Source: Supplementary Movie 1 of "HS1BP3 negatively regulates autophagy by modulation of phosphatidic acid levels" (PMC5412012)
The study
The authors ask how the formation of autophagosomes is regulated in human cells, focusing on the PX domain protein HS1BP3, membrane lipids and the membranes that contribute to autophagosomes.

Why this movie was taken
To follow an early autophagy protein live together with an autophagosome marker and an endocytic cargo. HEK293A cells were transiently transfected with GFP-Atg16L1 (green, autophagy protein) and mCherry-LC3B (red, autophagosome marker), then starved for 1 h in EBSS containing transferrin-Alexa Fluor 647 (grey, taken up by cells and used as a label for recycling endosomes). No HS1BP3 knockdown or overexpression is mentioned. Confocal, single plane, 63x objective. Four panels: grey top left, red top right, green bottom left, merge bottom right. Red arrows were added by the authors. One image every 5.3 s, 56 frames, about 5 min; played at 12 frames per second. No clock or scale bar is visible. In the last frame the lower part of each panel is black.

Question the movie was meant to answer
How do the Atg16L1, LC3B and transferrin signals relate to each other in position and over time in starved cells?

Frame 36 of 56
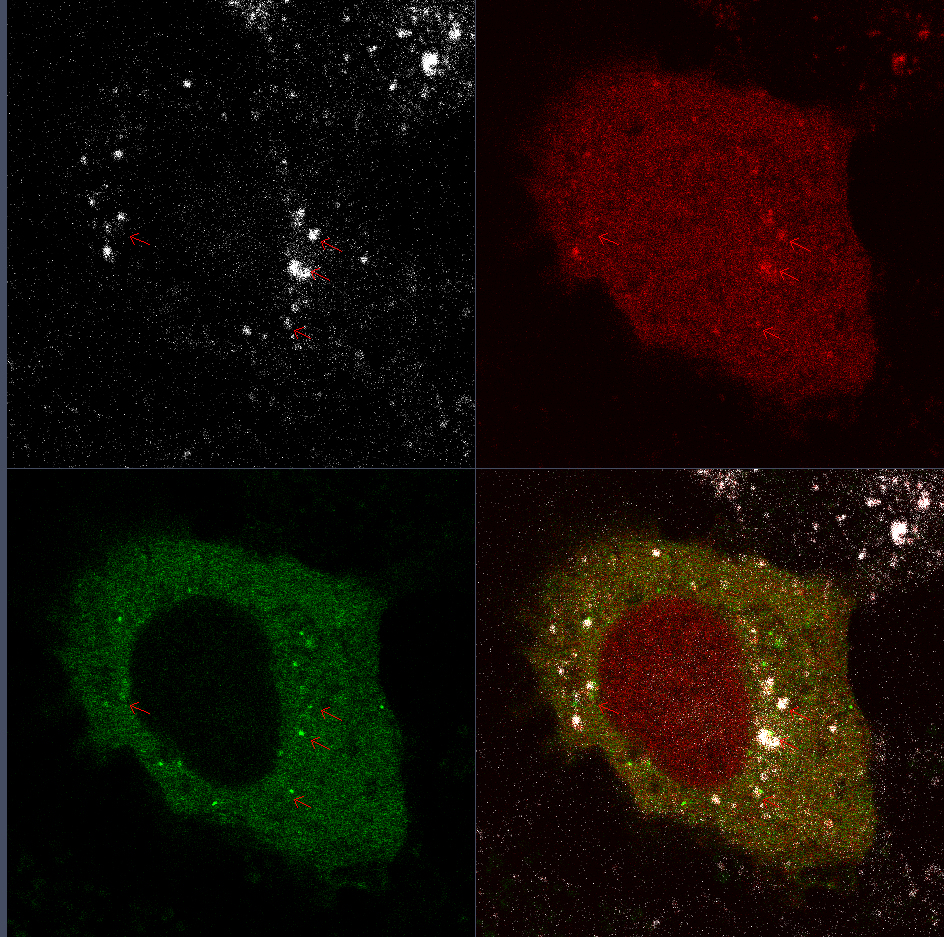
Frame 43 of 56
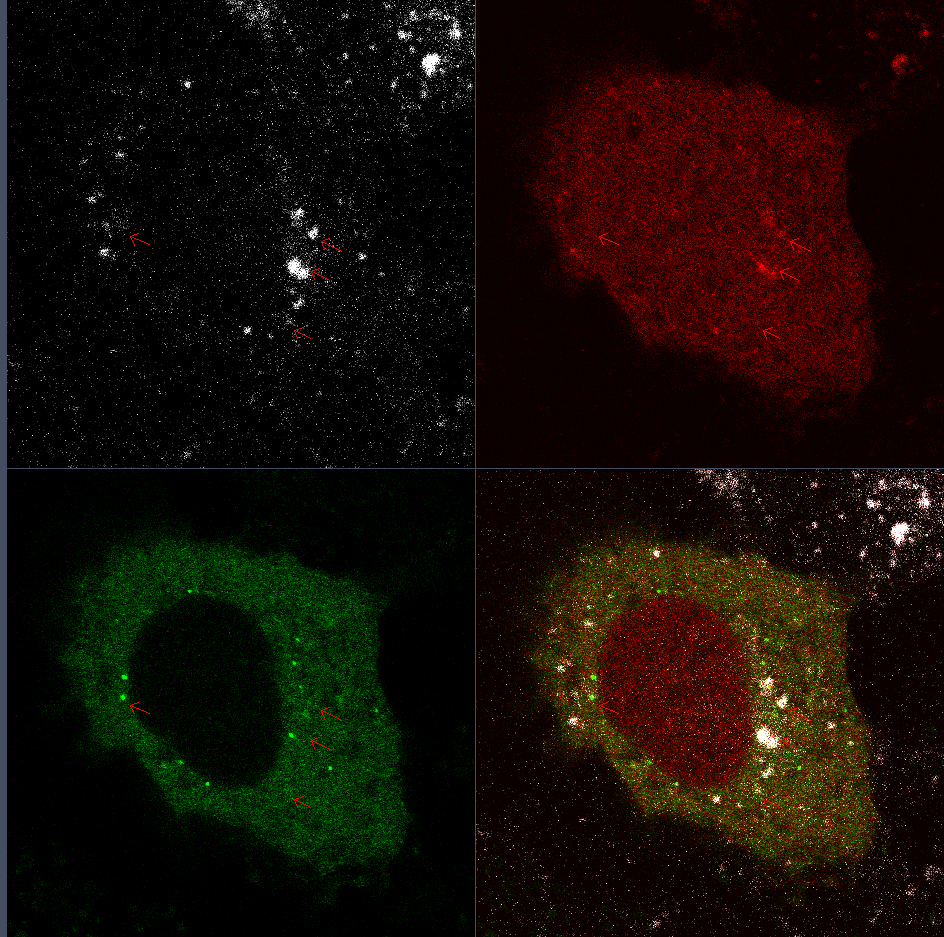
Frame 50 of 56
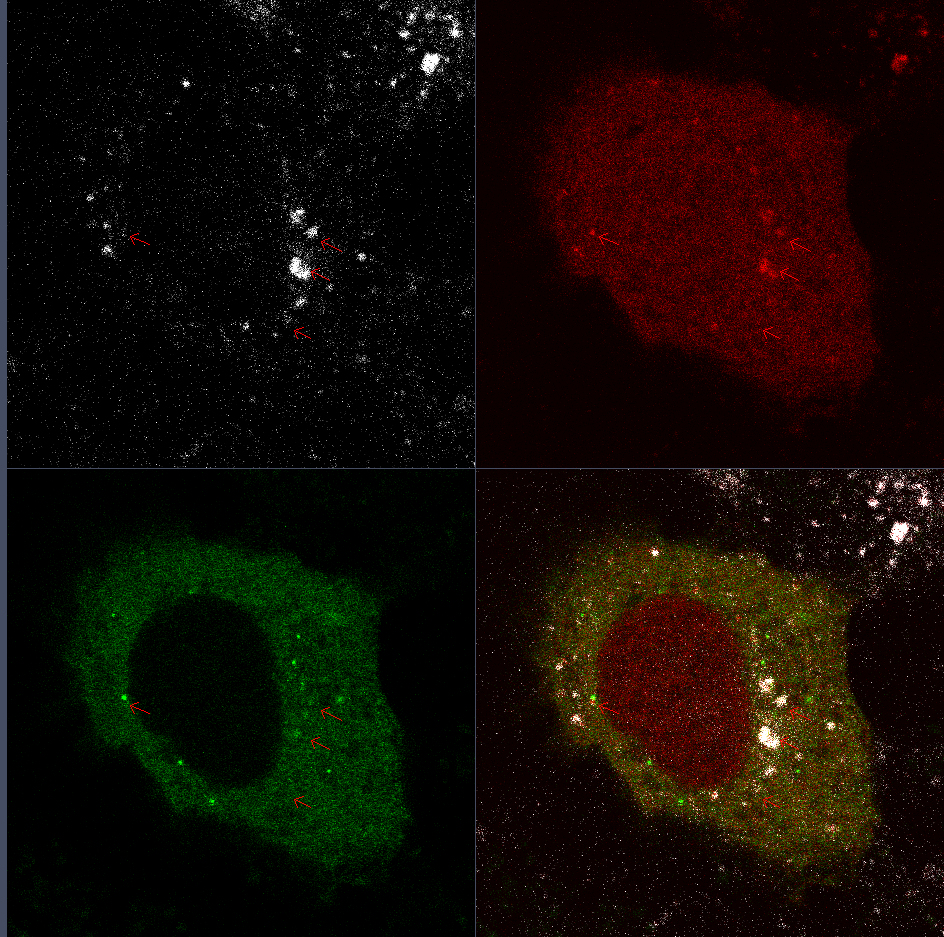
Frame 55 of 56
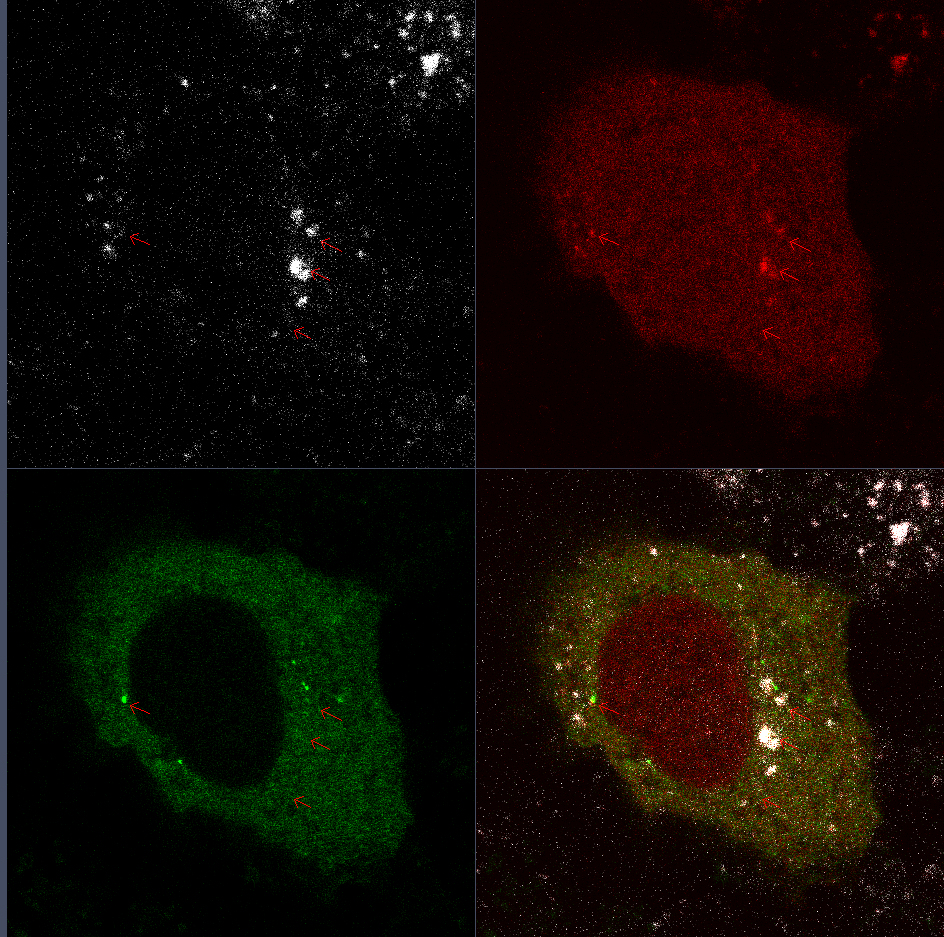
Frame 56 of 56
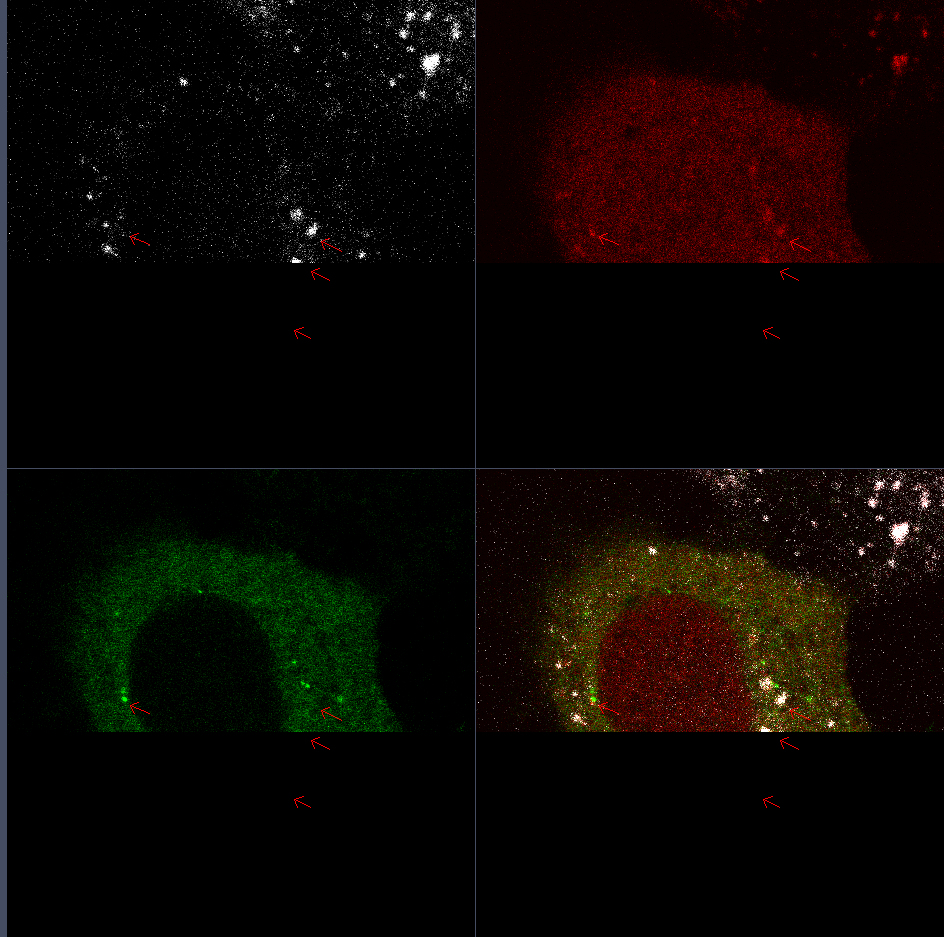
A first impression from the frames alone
Ordered handover at one site: transferrin endosome, Atg16L1 arrival, transferrin loss, then LC3B. Seen: an Atg16L1 punctum glides along the nuclear edge to a transferrin endosome (frames 29-36). Two bright Atg16L1 puncta then stand there (frame 43). Transferrin falls while nearby endosomes keep theirs, and an LC3B spot joins the surviving punctum from about frame 44 to the end, with Atg16L1 slightly enlarged and elongated. Known: Atg16L1 directs LC3 lipidation, and recycling endosomes are proposed to supply autophagosome precursors. Inference: the endosome may have primed the site, or given up membrane or lipid while its cargo was sorted away, so that LC3B lipidation starts only after cargo leaves. Chance succession of unrelated vesicles in one plane remains possible; this is a single example.

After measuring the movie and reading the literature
Autophagy marker appears beside departed endosome, probably coincidence
At one spot in one starved cell, a transferrin-carrying endosome disappears shortly before an early autophagy dot gains the autophagosome marker LC3B, but the endosome was a separate object more than half a micrometre away and such a sequence of nearness and loss is no commoner than chance in this movie, so a handover is not shown.

Recycling endosomes are thought to supply membrane to autophagosomes, and Atg16L1 helps attach LC3. The first reader saw a transferrin endosome, Atg16L1 and LC3B follow one another at one place at the nuclear edge, with transferrin leaving before LC3B came.

The tests that could support a handover came out against it, and the decisive one, volume imaging of many onsets, cannot be run here. First, the objects are separate: averaged images place the endosome between two Atg16L1 puncta, 6-11 px, roughly 0.6-1.1 µm, from the one that later gains LC3B. Second, being near bright transferrin and then losing it occurs in 6 of 49 Atg16L1 tracks against 4.5 by displacement, p=0.25, and is not enriched at any of nine settings. Third, of three abrupt transferrin losses with Atg16L1 within 10 px, LC3B followed only this one, and on the farther of its two puncta.

Much of the sequence itself is real, as one event in one cell. A punctum glides down the nuclear edge at frames 30-33 and a second settles at (116,228). The transferrin spot collapses between frames 40 and 41 while neighbours hold, leaving a brief halo. Red at the bright punctum is at background at frame 43, appears at 44 and is steady from 49. It is not the arrow, GFP bleed or transferrin crosstalk. It is the only clean LC3B onset among 49 tracks.

Some results go against my reading. Mere contact with transferrin may be slightly above chance (22 of 49 v 17.0, p=0.09; two of nine settings reach p=0.03, uncorrected). Red is a little raised at frame 39, below threshold. The only clean onset does follow a loss, and counts are too low to exclude a rare link.

Red on transferrin endosomes scales with transferrin in a neighbour without visible GFP, and no red beyond this remains on the target endosome. Apparent LC3B on bright endosomes here may largely be crosstalk or autofluorescence; this is an inference from display images, and dim spots in the transfected cell are redder than in the neighbour.

The paper's arrow marks this site as triple-positive, without the order; Supplementary Fig. 5c shows another region. WIPI2 on RAB11A membranes and then LC3 is published (PMC5896254). What would be new, transferrin loss before LC3B, is one coincidence-compatible event; its cause is untested.

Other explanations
1. True handover: endosome gives membrane or lipid, sorts away transferrin, then LC3B is lipidated. For: order, closeness, possible contact excess. Against: separate objects, 6 of 49 near-then-lost v 4.5 by chance, 1 of 3 losses followed by LC3B, earlier visits without LC3B. About 8%.

2. A ready-made Atg16L1/LC3B structure enters focus. For: the punctum flickers at 33-42, single plane. Against: bright at 43 with red at background (12), LC3B detected one frame later and steady six frames later. About 15%.

3. The endosome was already LC3B-positive. For: red is visible on it when bright (frames 16-22, 37-38). Against: crosstalk-corrected red on it at 33-40 is -2.0 (SD 3.8), and 1.2 (SD 3.7) with the smallest correction. Red at transferrin spots follows transferrin in a neighbour without visible GFP (r 0.80), with similar values per brightness bin in both cells from 70 up (25.0 v 24.6; 46.5 v 42.0), though at lower bins the transfected cell is redder (6.4 v 1.8; 13.3 v 7.8). So Alexa 647 crosstalk or shared autofluorescence is likely, not proven. About 5%.

4. Arrow, noise, GFP bleed or transferrin crosstalk as the final red spot: rejected, about 2%.

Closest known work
Nearest, PMC5896254 (opened; passages): live imaging in HeLa shows WIPI2 appearing on RAB11A membranes on starvation and marking sites where LC3 later appears (Fig 4I, Video S3); autolysosomes are mostly detached from RAB11A membranes; transferrin receptor is found on LC3 structures. Same: early factor at or near recycling endosome, LC3 later. Differs: RAB11A and WIPI2, real overlap, transferrin receptor as cargo on LC3 structures.
PMC3791395 (opened; passages): live homotypic fusion of ATG16L1 vesicles with progressive RAB11 recruitment. Differs: no LC3 onset after cargo loss in the passages read.
PMC5891424 (opened; passages): SNX18/dynamin-2 generate ATG9A and ATG16L1 precursors from recycling endosomes; no such live order.
PMC7337497, PMC10851258 (not opened; abstracts): the ATG16L1 complex drives LC3 lipidation.
Left as new: only the transferrin loss just before LC3B, seen once, between separate objects, and not above chance. No search hit described it.

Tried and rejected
Arrow overlay as the red spot: masked, spot absent at 41-43. Bleaching or whole-field defocus as the transferrin loss: neighbours steady. GFP bleed into red: bright green at 43 without red. Crosstalk as the final red spot: transferrin there is too low to predict it. Enrichment of near-then-lost: not found at any of 9 settings; low counts limit power. The onset rule does find the target (frame 49), so it can detect a visible case, but finds no other. Tracks near (152,294), (138,88), (72,116), (320,176) carry intermittent corrected red with no clear onset or preceding transferrin loss, so LC3B without such loss exists but cannot be aligned. After the loss at (165,281), with Atg16L1 16 px away, corrected red is intermittently above threshold (up to 57), but it was already up to 41 before. Crosstalk: 75% of red peaks lie within 3 px of a transferrin peak v 5% expected; in the other movies red also scales with transferrin outside the GFP cell (r 0.78, 0.82; slopes 0.08, 0.13), rough because registration was approximate and off-cell samples were mixed.

